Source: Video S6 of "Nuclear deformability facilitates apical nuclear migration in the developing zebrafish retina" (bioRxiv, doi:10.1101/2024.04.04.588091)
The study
The authors film nuclei in the retinal neuroepithelium of living zebrafish embryos, a densely packed tissue of elongated cells attached apically and basally. They overexpress the nuclear envelope protein Lamin A in single cells or in the whole tissue and test what this does to nuclear mechanics, nuclear movement and division.

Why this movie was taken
It shows nuclei in the tissue upon laser ablation. The legend names no Lamin A overexpression, and the text cites the movie when discussing control nuclei; exact genotype and age are not given. Single grey panel: H2B-RFP, a histone marker, labels nuclei; only a few are visible. Labels in the frames read 'Retina', 'apical' (solid line, top) and 'basal' (dashed line, bottom). A red dot appears in some frames; its meaning is not stated (in other movies of this paper it marks the nucleus followed). Interval 10 s; some frames in the file are repeats. No clock or scale bar is seen or stated; ablation site and time are not given.

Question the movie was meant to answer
How do nuclei in the tissue behave, in shape and position, upon laser ablation?

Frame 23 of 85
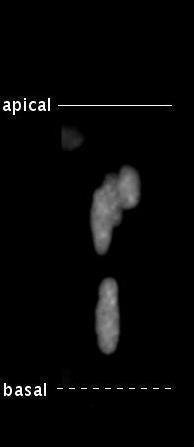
The retinal neuroepithelium is a pseudostratified tissue: each progenitor is a thin cell spanning from apical to basal surface, and its nucleus, the bulkiest organelle, sits at whatever depth the crowd allows. H2B-RFP marks the chromatin of only a few cells, so the dark space around them is probably packed with unlabelled neighbours. In this tissue, nuclei are known to drift through the interphase depths and move actively to the apical surface before mitosis, driven by actomyosin. A nucleus must therefore squeeze between others, and its stiffness, set largely by the lamina and chromatin, should affect how it deforms. Laser ablation disturbs this packing; how nuclei then change shape and position can reveal whether neighbours were confining or loading them.

Here the labelled nuclei look like interphase nuclei, with smooth outlines, mottled chromatin and no condensed mitotic figure. The most basal one is about three times longer than wide along the apicobasal axis, as expected if its slender cell and neighbours squeeze it from the sides. Nearer the apical side, a tapered nucleus overlaps an irregular one and a plumper one, though projection may exaggerate their contact. No damage is evident, and this frame alone cannot show whether ablation has already occurred.

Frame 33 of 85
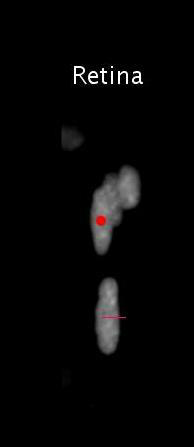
The nuclei have not changed because this is still the opening time point, held on screen: each keeps the same outline, depth and chromatin mottling. It therefore cannot show whether the tissue is mechanically at rest.

What the added marks suggest is the design of the test. A dot now sits on the tapered nucleus, probably the one to be followed. A thin line runs from inside the elongated basal nucleus out past one of its sides, at about mid-length, possibly the laser cut, though its meaning is not stated. The chromatin under it is continuous, with no gap, bleached band or recoil, so no damage is visible yet.

If the basal nucleus is the target, destroying it could remove an obstacle on the basal side of the tapered nucleus. A followed nucleus pushed by its crowded neighbours might then move or deform toward the freed space, whereas one held in place by its own cytoskeleton might stay put.

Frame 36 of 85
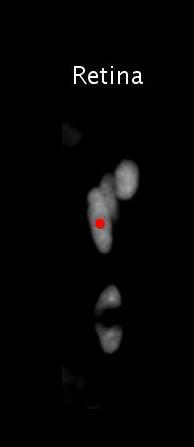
The laser has now cut the elongated basal nucleus, confirming the thin line as the cut site: between one frame and the next its middle loses H2B-RFP signal, leaving two chromatin caps. Bleaching alone could darken the middle, since H2B exchanges slowly. However, the gap is wider than the line, rounded and open on one side, and the apical cap's tip has shifted basally, so the nucleus is probably physically ruptured. The caps have not sprung apart; a thin remnant on the uncut side, or compression by unlabelled neighbours, may hold them close.

The followed tapered nucleus tilts slightly, but its basal tip stays at nearly the same depth, so it has not yet entered the disturbed region. Any response may need longer, or the remaining caps and cell body may still fill the space. The plump nucleus edges apically and separates from its neighbour, but this began before the cut, as did small changes in the target's outline. Such movements are probably the tissue's normal jostling, the baseline against which a response must be judged.

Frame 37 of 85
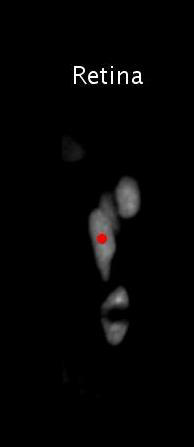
The tissue now moves in toward the wound, and the followed nucleus flows and stretches basally, so the delayed response raised earlier has arrived. Labelled nuclei apical to the cut all shift basally within one frame. The followed nucleus moves most, its tip about one and a half times as far as the plump and most apical nuclei, which move by similar amounts, as if a whole column of tissue shifts together. The basal cap shifts apically. This opposed motion argues against simple sample drift, though drift may contribute.

The followed nucleus's basal tip travels somewhat farther than its rear, so the nucleus lengthens and its front narrows into a beak, nearly closing the gap to the apical cap. A deformable nucleus squeezing through a narrow passage would look like this. The ruptured target also shortens end to end, as if compressed. If one frame is about 10 s, this is much faster than the earlier jostling. Probably ablation lowered local resistance and crowded neighbours pushed material inward; wound-induced actomyosin contraction or pulling within the nucleus's own cell remains possible. The plump nucleus's earlier apical drift reverses, suggesting that it too is carried passively.

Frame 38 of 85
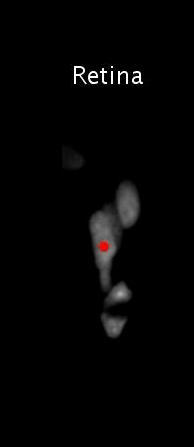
The followed nucleus pushes farther toward the wound by extruding a narrow front: its basal beak has become a nearly parallel-sided neck, less than half the body's width, filled with continuous H2B-RFP-labelled chromatin. The tip advances nearly twice as far as the rear, so the nucleus is deforming rather than sliding as a rigid body. The neck probably follows a tight channel between unlabelled neighbours, with its wide shoulder held back.

The tip is now alongside the apical cap, which shifts apically and sideways, while the basal cap also moves apically and the dark gap narrows. Tissue is therefore still converging from both sides.

The nuclei farther apically also keep moving basally, but more slowly than in the previous frame. The plump one lengthens slightly and now meets its neighbours; it and the most apical one shift at least as far as the followed tip and farther than the followed rear, which fits a wide shoulder that lags behind the moving tissue. Release of crowding stress remains a good explanation, but contraction could produce similar inflow, and these outlines do not distinguish pushing from pulling.

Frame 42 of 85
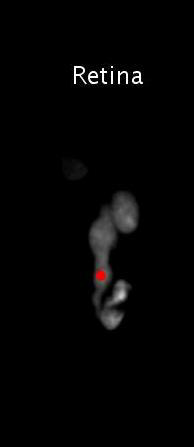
The followed nucleus passes its chromatin through the narrow passage in stages. Its tip first stalls beside the apical cap while the neck widens, then advances again as a much thinner tail that reaches the basal cap. The tip has moved far more than the rear. The nucleus is now two swellings joined by a waist, with the tail ahead and H2B-RFP signal continuous throughout, so there is no sign that it has broken, though the overlapping irregular nucleus may add to the rear swelling. The lamina and chromatin of this nucleus evidently yield to strong local strain, and the waist probably marks a tight spot between unlabelled neighbours.

The apical cap is drawn out into a slanted strand as the tail passes, perhaps squeezed aside. The basal cap stops moving apically partway through, while the apical nuclei keep moving basally, so the inflow is now mostly one-sided. The plump nucleus shortens and rounds again as it descends, so its earlier stretch was reversible. Pushing by crowded neighbours still fits, but pulling on the tip is not excluded.

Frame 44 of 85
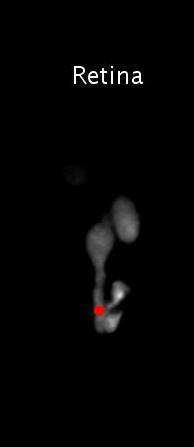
The followed nucleus keeps feeding chromatin into the wound, and its leading part empties forward. The front swelling shrinks as the tail behind the tip thickens, leaving a long thin neck between a teardrop-shaped rear and a broader front that now lies alongside the basal cap. H2B-RFP signal stays continuous, although overlap with the irregular nucleus could still hide a boundary between two nuclei. The dot's sudden jump at the end is probably re-marking of the leading end, as the nucleus itself advances more gradually.

The tip moves roughly three times as far as the rear, which descends no faster than the plump nucleus. The rear is therefore probably carried with the surrounding tissue while the front yields further, and the nucleus is now about two thirds longer than before the cut. As the front arrives, the basal cap narrows and no longer moves apically, suggesting the invading nucleus is wedging it aside. The plump nucleus lengthens again, consistent with fluctuating squeeze as the crowd flows. Pushing and pulling remain indistinguishable.

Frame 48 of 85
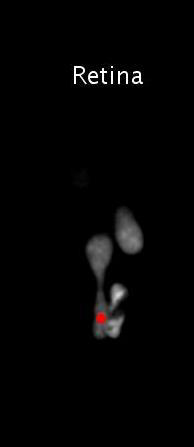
The followed nucleus now advances mainly by bringing its rear up, reversing the earlier pattern. The rear moves farther basally than the tip, so the whole nucleus shortens slightly. The front no longer races ahead and is probably meeting resistance, while the surrounding tissue still carries the rear, which keeps pace with the plump nucleus.

Between them, the long even neck sharpens into a short, very thin waist, giving an hourglass shape. The waist shifts basally with the rear, so the squeezing neighbours are probably moving too, rather than forming a fixed ring. H2B-RFP dims there but remains continuous. A stretched chromatin bridge fits, though two overlapping nuclei are still possible, especially as the irregular nucleus's apical remnant has faded from view.

The basal cap now shifts slightly basally with the invading front, and the apical cap's strand shortens. The plump nucleus tapers apically into a pear shape as it descends, so neighbours are still reshaping it.

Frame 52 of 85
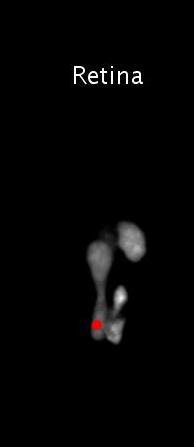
The inflow is dying down, and the followed nucleus is relaxing its tightest constriction. Its tip is almost stationary while the rear creeps basally and then stops, so the nucleus shortens slightly. The space ahead is probably filled, or resistance there now balances the driving stress. The hairline waist becomes a neck several times wider, as if chromatin is refilling it or the squeeze has eased. This favours one nucleus with a stretched bridge over two overlapping ones, without proving it.

The plump nucleus descends faster at first, mostly at its apical end, and rounds from a pear into a compact oval before also settling. Its H2B-RFP signal, which fell during the inflow, rises by about a quarter as it shortens, so it is probably also tilting or moving back into the imaged depth, and its rounding cannot be read as release from squeezing alone. The basal cap shifts basally early on although the followed tip barely moves, so direct wedging by that tip cannot fully explain its displacement; unlabelled neighbours probably contribute. A dim body appears beside the followed nucleus's rear, where the irregular nucleus was last seen; it may be that nucleus coming back into the imaged depth.

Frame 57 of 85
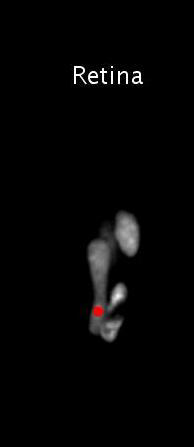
The followed nucleus is recovering from its squeeze, and the basal inflow has given way to a weak return. Its neck steadily widens while the rear keeps nearly its full width, changing the hourglass into a tapered club. The narrowest point also shifts toward the front as the overall length shrinks slightly. Chromatin is probably spreading back into the passage as local pressure eases, with the lamina's elastic recovery perhaps helping. Labelled nuclei also regain H2B-RFP brightness together, so part of the neck's brightening may be tissue returning to the imaged depth, but that would not widen the neck this much. The broad, continuous H2B-RFP bridge further favours one deformed nucleus and gives no sign of rupture.

The nucleus's tip retreats slightly apically, mostly late, while the rear barely shifts. The plump nucleus moves apically more clearly and elongates again. The caps move less, so uniform sample drift cannot explain it all. Partial tissue recoil is possible, but resumed jostling fits too, since the plump nucleus drifted apically before the cut. The dot moves farther apically than the nucleus's outline, so its shift overstates this retreat. The target's caps remain separate, with no sign of repair.

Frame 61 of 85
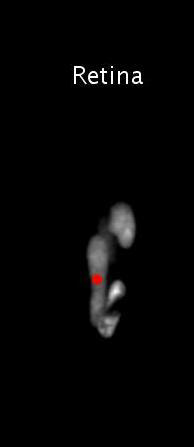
The followed nucleus continues to recover. Its neck fills out until it is close to a smooth column, wider at the rear and with only a faint waist, and its front retreats apically more than its rear, so it shortens a little further. The gradual thickening with continuous H2B-RFP fits chromatin spreading back through the former constriction as squeezing eases, with elastic recoil of lamina and chromatin probably contributing. The large residual elongation suggests either incomplete relaxation or continued lateral confinement.

The plump nucleus moves apically about as far as the followed tip, and its basal half narrows and becomes indented on the side facing the dim body, as if a neighbour is pressing into it. Both caps also shift apically, but less, so sample drift may account for part of the return, though not the differences or shape changes. The dot's late jump to mid-nucleus is re-marking, not fast nuclear movement. The caps remain separate.

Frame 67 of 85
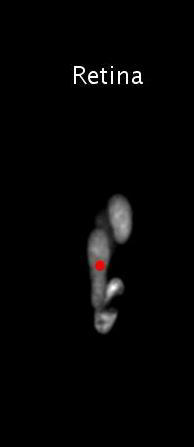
The followed nucleus is pulling its leading end back out of the wound. Its tip retreats steadily apically, while the rear stays put at first and follows only late and much less, so the nucleus shortens by roughly a tenth. The last waist disappears, leaving a smooth taper with a slightly broader rear and a slimmer front. Chromatin is therefore probably being drawn back toward the rear, with elastic recoil of lamina and chromatin or renewed squeezing around the tail as likely drivers. This continued shortening supports incomplete relaxation as one reason for the elongation seen earlier.

The tip no longer lies beside the basal cap, which edges sideways into the vacated space, as if no longer wedged aside. Both caps shift apically far less than the tip, so drift alone cannot explain the retreat. The plump nucleus also moves apically, loses its indentation and becomes a smooth, slimmer oval, another reversible deformation. Cytoskeletal pulling within the followed cell remains possible.

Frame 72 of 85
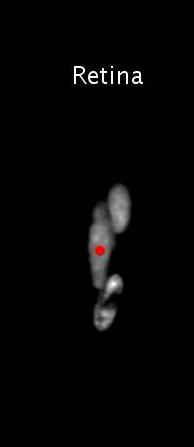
The followed nucleus keeps withdrawing from the wound and regaining a more compact form. Its tip retreats steadily apically, about twice as far as its rear, so the nucleus shortens by roughly another 13% into a blunt taper with no trace of the former neck. The strain imposed during the inflow is therefore largely reversible. Elastic recoil of lamina and chromatin fits, but the plump nucleus also moves apically with little shape change, so tissue return or cytoskeletal pulling probably contributes.

The tip has cleared the gap between the caps and sits beside the apical cap. In the vacated space, a faint H2B-RFP strand runs from the apical cap toward the basal cap, probably a leftover chromatin thread rather than repair. Both caps move apically only slightly.

A dim body strengthens behind the followed nucleus and bulges along its side. It may be the irregular nucleus returning to the imaged depth, and this overlap makes the rear's outline and apparent width uncertain.

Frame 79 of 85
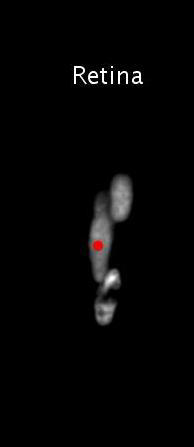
The followed nucleus has nearly stopped withdrawing relative to the wound and is now mostly carried apically with its surroundings. Its tip moves only slightly farther than the two caps of the cut nucleus and stays beside the apical cap, whereas earlier it clearly outran them. The shift common to all the nuclei may be sample drift. However, the plump nucleus moves about twice as far as the caps, so a graded apical tissue return or resumed jostling probably adds to it.

The followed nucleus still shortens, but only slightly: the chromatin pattern in its rear moves apically a little less than its tip does. It settles into a smooth spindle, as its side bulge fades and the dim body stands out behind it, so the bulge was probably overlap. Most elastic recovery of lamina and chromatin is therefore probably over, and lateral confinement may maintain the remaining elongation. H2B-RFP stays continuous, with no sign of lasting rupture.

The target's caps remain separated by a dark gap beside the faint strand, so its chromatin shows no repair.

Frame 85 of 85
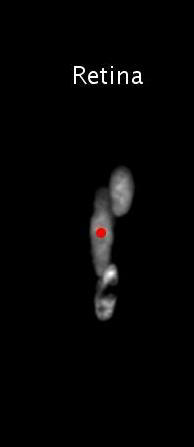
The tissue ends the movie close to a new balance: most of the remaining motion is a slow apical shift shared by all the labelled nuclei, including both caps of the cut one. Sample drift could explain that shared part. The followed nucleus's tip outruns the caps only slightly, and its smooth spindle shape hardly changes, so its elastic recovery is probably almost complete. Its dot moves about twice as far as its outline and overstates the movement.

The plump nucleus still changes: its apical end moves farther than its basal end, and it broadens into an oval, either from eased lateral squeezing or from rotation into the imaged depth.

The H2B-RFP strand beside the gap now joins the basal cap more visibly, but the gap persists, so the cut nucleus has not re-formed. Overall, ablation drew intact nuclei inward and strongly but reversibly deformed the followed one. That fits a compliant nucleus moved by its crowded surroundings, though pulling within its own cell is not excluded.

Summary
The retinal neuroepithelium packs nuclei at many depths in slender cells, so each nucleus is probably squeezed by mostly unlabelled neighbours. Times use 10 s per frame, counted from the cut at frame 36; repeated images occur only before it, so every later frame is a new time point. At 0 s, the laser splits the most basal H2B-RFP nucleus into two chromatin caps. By about 10–20 s (frames 37–38), intact nuclei shift basally and the followed nucleus extrudes a narrow neck toward the wound. By about 2 min (frame 48), its front lies beside the basal cap, joined to its rear by a very thin chromatin bridge. The inflow stops at about 2.5 min (frames 51–52). The neck then refills, and from about 3 min (frame 55) the nucleus withdraws and shortens, ending at about 8 min (frame 85) as a smooth spindle. Crowding pressure released into the wound and a compliant, elastic nucleus fit this sequence. Wound contraction or pulling within the cell is not excluded.

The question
The movie answers clearly how these nuclei behave, but only partly why. After ablation (frame 36), intact nuclei move basally toward the wound (frames 37–52), fastest in the first frame. The followed nucleus lengthens by roughly two thirds, narrows to an hourglass, then regains nearly its starting length (frames 52–85). The plump nucleus also descends and changes shape, but more mildly, and ends near its starting depth. The cut nucleus stays in two main pieces. The followed nucleus ends farther basal than it began, beside the apical cap, so its shape recovers more fully than its position. Intact nuclei dim during the inflow and brighten again as it ends, so they probably also leave and re-enter the imaged depth, which makes some shape changes uncertain. One ablation, few labelled nuclei, possible drift and no membrane or actomyosin marker cannot separate pushing from pulling.

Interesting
1. The tissue inflow partly reverses: the plump nucleus descends, then returns near its starting depth. About two fifths of that return is shared with both caps and could be drift; the rest, about half of its descent, is movement relative to the wound. Transient wound contraction, release and refilling of packing, or swelling of damaged cells could explain this. Moderate confidence. Image myosin and membranes after ablation, with fiducial markers and with myosin inhibited.

2. The followed nucleus survives a hairline waist and recovers within minutes, suggesting low, largely elastic resistance. Fairly sure of the shape recovery, although overlap with the irregular nucleus and movement through the imaged depth leave slight doubt about the bridge. Label that cell alone with a lamina marker and a nuclear-localised fluorescent protein to test for rupture, and compare with raised Lamin A.

3. The cut nucleus's caps become brighter and more compact than intact nuclei, especially the apical one, even while the intact nuclei dim, and a strand later links them. This could be chromatin condensation in a dying cell, compression, or tilting and focus. Low confidence in the cause. Follow for hours with a death reporter, a membrane marker and three-dimensional intensity measurements.

